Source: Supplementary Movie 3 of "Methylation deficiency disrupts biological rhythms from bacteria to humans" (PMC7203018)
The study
The authors use 3-deazaneplanocin A (DZnep), a drug that inhibits the methyl cycle enzyme adenosylhomocysteinase (AHCY), to test whether methyl metabolism matters for biological rhythms in many organisms.

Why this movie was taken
It is the test on the mouse somite segmentation clock. Presomitic mesoderm tissue from transgenic pHes7-UbLuc mouse embryos, which carry a highly destabilized luciferase driven by the Hes7 promoter, was embedded in agarose and cultured with luciferin. One representative embryo per treatment is shown: left, 0 uM (vehicle, water); right, 100 uM DZnep. Green is pseudo-coloured luminescence (Hes7 promoter activity), merged with grey brightfield images. Red arrowheads were added by the authors to mark new somites as they appear. Images were acquired every 5 min with a x10 objective; luminescence exposure was 4 min 25 s. The movie has 170 frames; no clock or scale bar is visible in the frames seen, and one frame per 5 min is likely but not stated.

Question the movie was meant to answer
Does DZnep change the Hes7 luminescence signal over time, the growth of the tissue or the formation of somites, and if so, how?

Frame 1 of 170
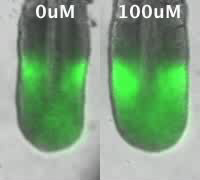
Two mouse tail explants are running the segmentation clock. In each, paired strips of presomitic mesoderm flank the midline neural tube and notochord, with the tailbud at the rounded free end and older tissue toward the head. From other work, Hes7 protein represses its own promoter and is quickly degraded, so each cell oscillates with a period of about 2–3 h. Notch signalling keeps neighbours in step, and the rhythm slows toward the anterior, so expression sweeps forward from the tailbud as a wave. Each cycle normally sets aside one somite pair, while the tailbud supplies new mesoderm and lengthens the axis. The unstable luciferase reports recent Hes7 promoter activity.

DZnep blocks AHCY, so S-adenosylhomocysteine should build up and inhibit methyltransferases acting on RNA, histones and other targets. The test is whether the clock, growth and segmentation depend on that flow of methyl groups.

Both explants are already in a cycle: Hes7 activity is strongest in paired anterior bands, weaker across the posterior mesoderm and tailbud, and nearly absent along the anterior midline and further headward. The treated explant is broader, with brighter bands reaching further tailward. One frame cannot separate a drug effect from differences in embryo size, clock phase or reporter level.

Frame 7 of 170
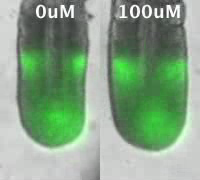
Both explants are handing over from one clock cycle to the next: the old wave is finishing in the anterior presomitic mesoderm while tailbud cells start a new pulse of Hes7 transcription. The bands narrow mainly because cells at their tailward side go dark, while their headward limit barely moves relative to the tissue, as expected of a wave slowing and compressing where the mesoderm matures. Hes7 protein has probably built up in those darkening cells and shut its promoter, with the unstable luciferase soon lost. In the tailbud, the earlier Hes7 has presumably been degraded, releasing the promoter.

The new tailbud pulse brightens over about 30 min (if frames are 5 min apart), slightly earlier in the control. The treated bands dim strongly, so promoter shut-off and restart both still work under DZnep. The small lag could be phase, since methyl depletion may need longer to act. No new somite boundary is evident yet.

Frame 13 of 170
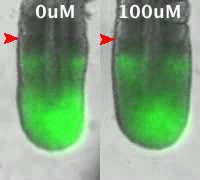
The control tailbud is now driving a full new wave of Hes7 transcription, while the treated one, similarly bright at the start of this interval, is falling behind. Control luminescence climbs until the display saturates, then reaches forward as two arms beside the dark midline. This spread probably reflects presomitic cells switching on in sequence, since 30 min is short for cells to migrate that far; the neural tube and notochord do not join in. The treated pulse brightens more slowly and stays a rounded tailbud patch. This widening lag suggests that DZnep slows or weakens promoter reactivation, but a starting phase difference remains possible.

The old anterior bands fade in place in both explants, so Hes7 shut-off still works in treated cells. The authors mark a new somite in both at the same time, headward of those bands. In other work, boundaries are set at least a cycle before they appear, so this somite was probably specified largely before the drug could act.

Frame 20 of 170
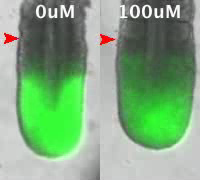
Control presomitic cells are carrying the new Hes7 wave forward, while the treated pulse builds more gently toward a lower crest. The control arms extend beside the axis and fill in evenly, and their front sharpens as the old anterior bands disappear. This fits cells switching on in sequence and largely in step within each region. The saturated display hides whether the tailbud has passed its peak.

Treated tailbud luminescence still rises, but slowly, and a weak haze spreads into the flanking mesoderm while the old bands fade to a faint, diffuse remnant. The oscillator is therefore still switching on and passing its phase forward. After about 35 min its signal still has not reached the control's earlier brightness, so a starting phase difference alone now looks less likely. Reduced methylation may be weakening Hes7 activation, or neighbouring cells may be losing synchrony; tissue-level luminescence cannot distinguish these.

The control tailbud also advances by about a tenth of the explant's width, consistent with axis elongation, whereas the treated tip does not move. No further somite is marked in either.

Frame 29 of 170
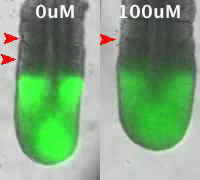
The control presomitic cells are now shutting Hes7 off behind the wave, most clearly between its two bright parts. The arms shorten from their tailward side into paired anterior bands with a nearly fixed headward limit, while the tailbud patch shrinks to a rounded core. Hes7 protein has probably accumulated and repressed its promoter in the darkening cells. The core is still saturated but shrinking, which suggests decline from a very high peak rather than a new pulse.

The treated wave also moves on: its tailbud crests and dims while the flanking mesoderm brightens into weak paired arms. The phase still travels forward, but at low amplitude and without the control's sharp contrast, consistent with weaker Hes7 transcription, poorer synchrony, or both.

The authors mark a second somite in the control only. Its boundary lies headward of the current band, so this wave did not create it. The control tip keeps extending, by about an eighth of the explant's width in 45 min, while the treated tip barely moves. Slower segmentation under DZnep is plausible, but one missed mark could still be a delay.

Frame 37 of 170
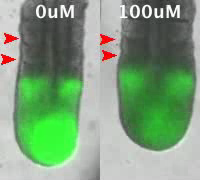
The control tailbud has started another Hes7 pulse, a little over 2 h after the last one began if frames are 5 min apart, which fits the normal mouse clock. Its luminescent domain widens steadily across the tailbud while the anterior bands shrink and fade in place. The core never darkens on this display, so its true low point between pulses is hidden by saturation.

The treated mesoderm is only now completing the stage the control reached about 40 min ago. Its weak arms condense into paired anterior bands as the cells behind them go dark, so wave travel and Hes7 repression persist. The tailbud keeps only a faint central patch, with no clear new pulse, so the phase gap remains large.

The authors now mark the treated explant's second somite, about 30 min after the control's, making the earlier missing mark a delay rather than a failure. It lies closer to the first than in the control, perhaps a shorter segment. The treated tip still does not extend, while the control's advances only slightly.

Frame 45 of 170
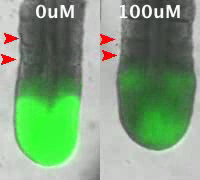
The control presomitic cells are relaying the new Hes7 pulse forward. Luminescence fills the tailbud and climbs through both strips of mesoderm in about 40 min (if frames are 5 min apart), while the previous anterior bands fade almost completely. One strip leads at first, but its partner catches up within about 10 min, so the two sides end nearly in step; a slight tilt of the explant could also cause this. The advance is quick at first, then slows at a sharp front, as expected where more anterior cells cycle more slowly.

The treated tailbud has begun a weak restart. Its central patch becomes modestly brighter and more distinct as the anterior bands fade in place, so the oscillator still cycles under DZnep. Its lag, small at the previous pulse, is now large, which favours a longer cycle over a fixed phase offset. Low amplitude suggests weak Hes7 activation or poor synchrony.

No further somite is marked, and neither tip visibly extends.

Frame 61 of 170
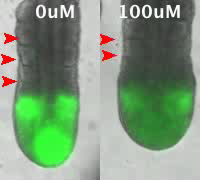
Control presomitic cells complete another full cycle, and a third somite is marked about when the wave reaches its headward limit. Luminescence stays saturated through both strips, then falls quickly in the mesoderm between tailbud and arms, leaving paired bands and a tailbud core. This repeats the stage seen about 2.3 h earlier if frames are 5 min apart. The bands now stop further tailward than the last set, as expected if the maturation front retreats each cycle, and the headward clefts look sharper, probably as somite cells epithelialize.

The treated pulse also travels: tailbud signal spreads and dims, the old bands vanish, and weak bands brighten further tailward, more strongly on one side. The treated tailbud crests about 2.7 h after its previous crest, so its cycle is longer as well as weaker. The bands return sooner than that because they now form nearer the tailbud, where the wave arrives earlier. The lingering diffuse haze could mean incomplete repression or poor synchrony. Treated tissue gains no third somite mark, and its tip does not extend; the control tip barely does.

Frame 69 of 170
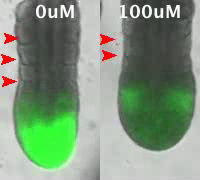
Control presomitic cells are handing over to another Hes7 cycle. The anterior bands fade almost to background in about 40 min (if frames are 5 min apart), while the tailbud domain widens and begins climbing the flanking mesoderm. One strip leads again, so that asymmetry recurs, though tilt could still contribute. The overlap shows different phases coexisting along the tissue: anterior cells are repressed as tailbud cells restart transcription.

Treated cells are completing their weaker wave. The diffuse posterior signal dims and the bands stand out evenly on both sides, so repression behind the wave and left–right coordination persist under DZnep. The tailbud shows no clear restart yet.

The treated clock is falling further behind. Its last crest of total luminescence came about 45 min after the control's, against about 15–20 min for the crest before, and its signal is still falling about 25 min after the control's has turned upward. A lag that grows each cycle means a longer period, not a fixed starting offset. The loss of amplitude adds to this, from weaker transcription or imperfect synchrony. Neither explant gains a somite mark, and neither tip clearly extends.

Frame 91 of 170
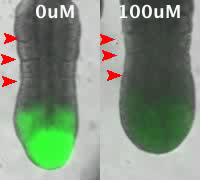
Control presomitic cells complete a third wave on schedule, whereas the treated oscillation is now late and very weak. The control wave reaches a sharp front, holds for about 40 min (if frames are 5 min apart), then repression opens a gap, leaving fading paired bands and a bright tailbud core. This stage recurs about every 2.3 h, and its front has again retreated tailward.

Treated bands fade in place into a dim haze. The tailbud then restarts faintly, brightening by about a quarter while the old bands are still disappearing, and the flanks are only beginning to follow. The cycle therefore still runs, but this restart comes about 1 h after the control's and total signal is roughly a fifth of the first treated crest. Weaker Hes7 transcription or cells drifting out of step could both cause the damping. Falling cell health or ATP could also dim luciferase. Progressive slowing and loss suit gradual methyl-cycle inhibition better than a simple phase offset.

A third treated somite is marked nearly 2 h after the control's, against a 30 min delay for the second, so segmentation is falling behind along with the clock. It was probably specified by an earlier weak wave. Its spacing is close to the control's, so the previous short segment was not a lasting trend. Both tips extend only slightly.

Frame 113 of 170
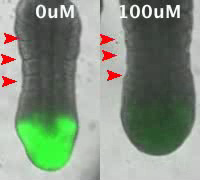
Control presomitic cells carry a fourth Hes7 wave forward, about 2.3 h after the third if frames are 5 min apart, while the treated mesoderm passes one last, very weak wave. The control's old bands vanish within about 55 min as luminescence climbs both strips, then the front almost stops. The midline notch deepens and signal begins to fall behind one band, probably as Hes7 protein represses its promoter again. The same strip leads. The front has retreated further tailward with almost no tip extension, so the oscillating mesoderm is shortening; maturation probably outpaces its replenishment.

In treated tissue the flanks brighten slightly and unevenly as the tailbud begins to dim, then both fade. This tailbud-to-flank order shows a travelling wave, cresting about 1.5 h after the control's third, so the lag has grown again. It forms no distinct bands, and could reflect weak transcription, cells out of phase, or both. The outline indents at the third somite mark, so some tissue shaping continues.

Neither explant gains a mark. The control has gone about 5 h without one despite strong waves. Its earlier clefts are still visible, yet no new cleft appears in the mesoderm tailward of them, so the lack of new boundaries is probably real. A missing mark alone therefore does not show clock failure; the slow, damped treated Hes7 waves are the stronger evidence.

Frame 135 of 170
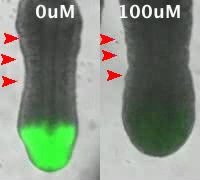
Control cells finish the fourth Hes7 wave and launch a fifth, while the treated mesoderm shows no clear cycle. The old control bands fade in place over about 35 min (if frames are 5 min apart), consistent with Hes7 repressing its promoter. Meanwhile the still-saturated tailbud domain widens, fills both strips within about 40 min, then its front almost stops and the midline notch deepens again. This wave crests about 2.1 h after the fourth, so the rhythm remains close to normal.

The bands now fade against the tailbud domain with little dark gap, probably because the shortened presomitic mesoderm holds less phase difference along its length. The front retreats only slightly and the tip barely extends.

Treated haze dims further, more so headward, fitting lost transcription, lost synchrony or declining cell health. Its tailbud signal holds level for about 1 h before falling again, which may be a trace of another pulse but is too faint to call one. The waist deepens on both sides, so the tissue still changes shape. Neither explant gains a somite mark; the control now has strong waves without marked segmentation for about 7 h. Its older clefts are also becoming harder to see, so boundary formation, or its visibility, limits the culture.

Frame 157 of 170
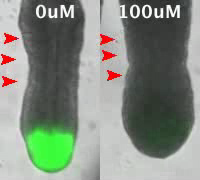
Control cells finish their fifth Hes7 wave and start a sixth, while treated cells lose more of their remaining signal without a visible pulse. In the control, both strips dim over about 35 min (if frames are 5 min apart), presumably through Hes7 autorepression, as a bright tailbud core persists. The new pulse expands before the old bands vanish, then its front flattens and nearly stops. One strip goes dark first and also relights first. That favours a real phase lead over the tilt I suggested, since tilt making one side dimmer should delay its relighting.

The cycle still takes roughly 2 h, but the active domain is shorter and narrower, with the tip nearly still. Oscillating mesoderm is probably maturing faster than it is replaced.

Treated haze shrinks to a faint posterior patch, mostly on one side. Lost transcription, desynchrony and declining health remain possible. Its waist deepens and its tip becomes slightly pointed, so shape changes outlast the visible rhythm. Neither explant gains a somite mark.

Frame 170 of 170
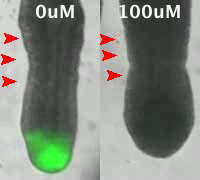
Control presomitic cells are shutting Hes7 off at the end of their sixth wave, so the oscillator still completes cycles about 14 h into the movie (if frames are 5 min apart). The front holds briefly, then both strips dim within about 45 min, presumably as Hes7 protein represses its promoter. One strip again goes dark before the other, further support for a left–right phase lead. The tailbud core shrinks, then widens slightly while the strips are still fading, probably the start of another pulse.

Treated cells lose their one-sided patch, leaving barely detectable signal and no restart. Their waist persists and neither tip clearly extends.

Neither explant gains a somite mark, so both end with three. DZnep's clear effects here are a slower Hes7 rhythm, about 3 h per cycle against about 2.3 h while it could be followed, and progressive damping of the luminescence. The second and third treated somites were delayed by a growing margin, and the treated tip extended less, but effects on segmentation or growth remain tentative with one embryo per treatment. Luminescence alone cannot separate lost transcription from desynchrony or failing cell health.

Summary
Presomitic mesoderm cells oscillate because, as known from other work, Hes7 protein represses its own promoter after a delay and is then lost; Notch signalling keeps neighbours in step (PMC5869006). Slower cycling headward turns the rhythm into waves. The unstable luciferase reports recent Hes7 promoter activity. Assuming 5 min per frame, control cells sent a wave from the tailbud about every 2.3 h (2.1–2.4 h), completing six by 14 h. The front where waves stopped retreated tailward, leaving a shorter oscillating domain. The authors marked control somites at about 0.8, 2.1 and 4.3 h.

Under 100 µM DZnep, cells started with strong bands, but the next pulse was weaker. Waves still travelled, at intervals of about 3 h, so the lag behind the control grew from about 15–20 min to 45 min to over 1.5 h at successive crests. The third treated wave, at about 8 h, was very faint, and no clear wave followed. By 14 h luminescence was barely detectable. Treated somites were marked at about 0.8, 2.6 and 6.3 h.

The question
For Hes7 the movie is clear: the treated rhythm both slows, by roughly 30%, and damps, while the control keeps cycling (compare frames 20, 61, 98 and 170). In the companion luminescence movie, single embryos at 20 and 50 µM also cycle more slowly, at about 2.6 and 2.8 h over the first waves. This fits other work, in which AHCY inhibition lengthens circadian cycles in eukaryotic cells (PMC9160962). For growth, the control tip advances by about a third of the explant's width, mostly by frame 29; the treated tip advances about a tenth, mostly after frame 69. For segmentation, the second and third treated marks come 30 min and nearly 2 h late (frames 31 and 75), in line with a slower clock, but both explants end with three. One embryo per dose, and no independent measure of cell health, leaves growth and segmentation effects tentative and the cause of damping open.

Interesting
1. Control Hes7 waves continue for almost 10 h after the last marked somite while their front retreats. At frames 97–121 the older clefts are visible but none appears tailward of them, so clock cycling has probably become uncoupled from boundary formation. After about 12 h the older clefts are hard to see, so later boundaries could be hidden. Staining for Mesp2, Uncx4.1 and N-cadherin at the end would test this.

2. One control strip repeatedly leads the other. It lights up first in all six waves, by about 5 min at first and up to about 20 min later, and in the last two waves it also darkens about 15 min earlier, which argues for a real phase lead rather than unequal brightness. Uneven damage or altered retinoic acid buffering might cause it. Confidence is low to moderate. Phase measurements in many flat-mounted explants, with unsaturated imaging, would test it.

3. The treated explant narrows into a deep two-sided waist near its last somite marks. Narrowing starts in the first 3 h and continues after clear Hes7 waves are lost. The control trunk narrows too, but its tail end narrows with it, whereas the treated tail end stays broad. Reduced convergence and elongation of the treated tail, or tissue death at the waist, could explain this. The shape change is certain, its cause unknown. Caspase and myosin staining, a constitutive luciferase and drug washout could separate these.

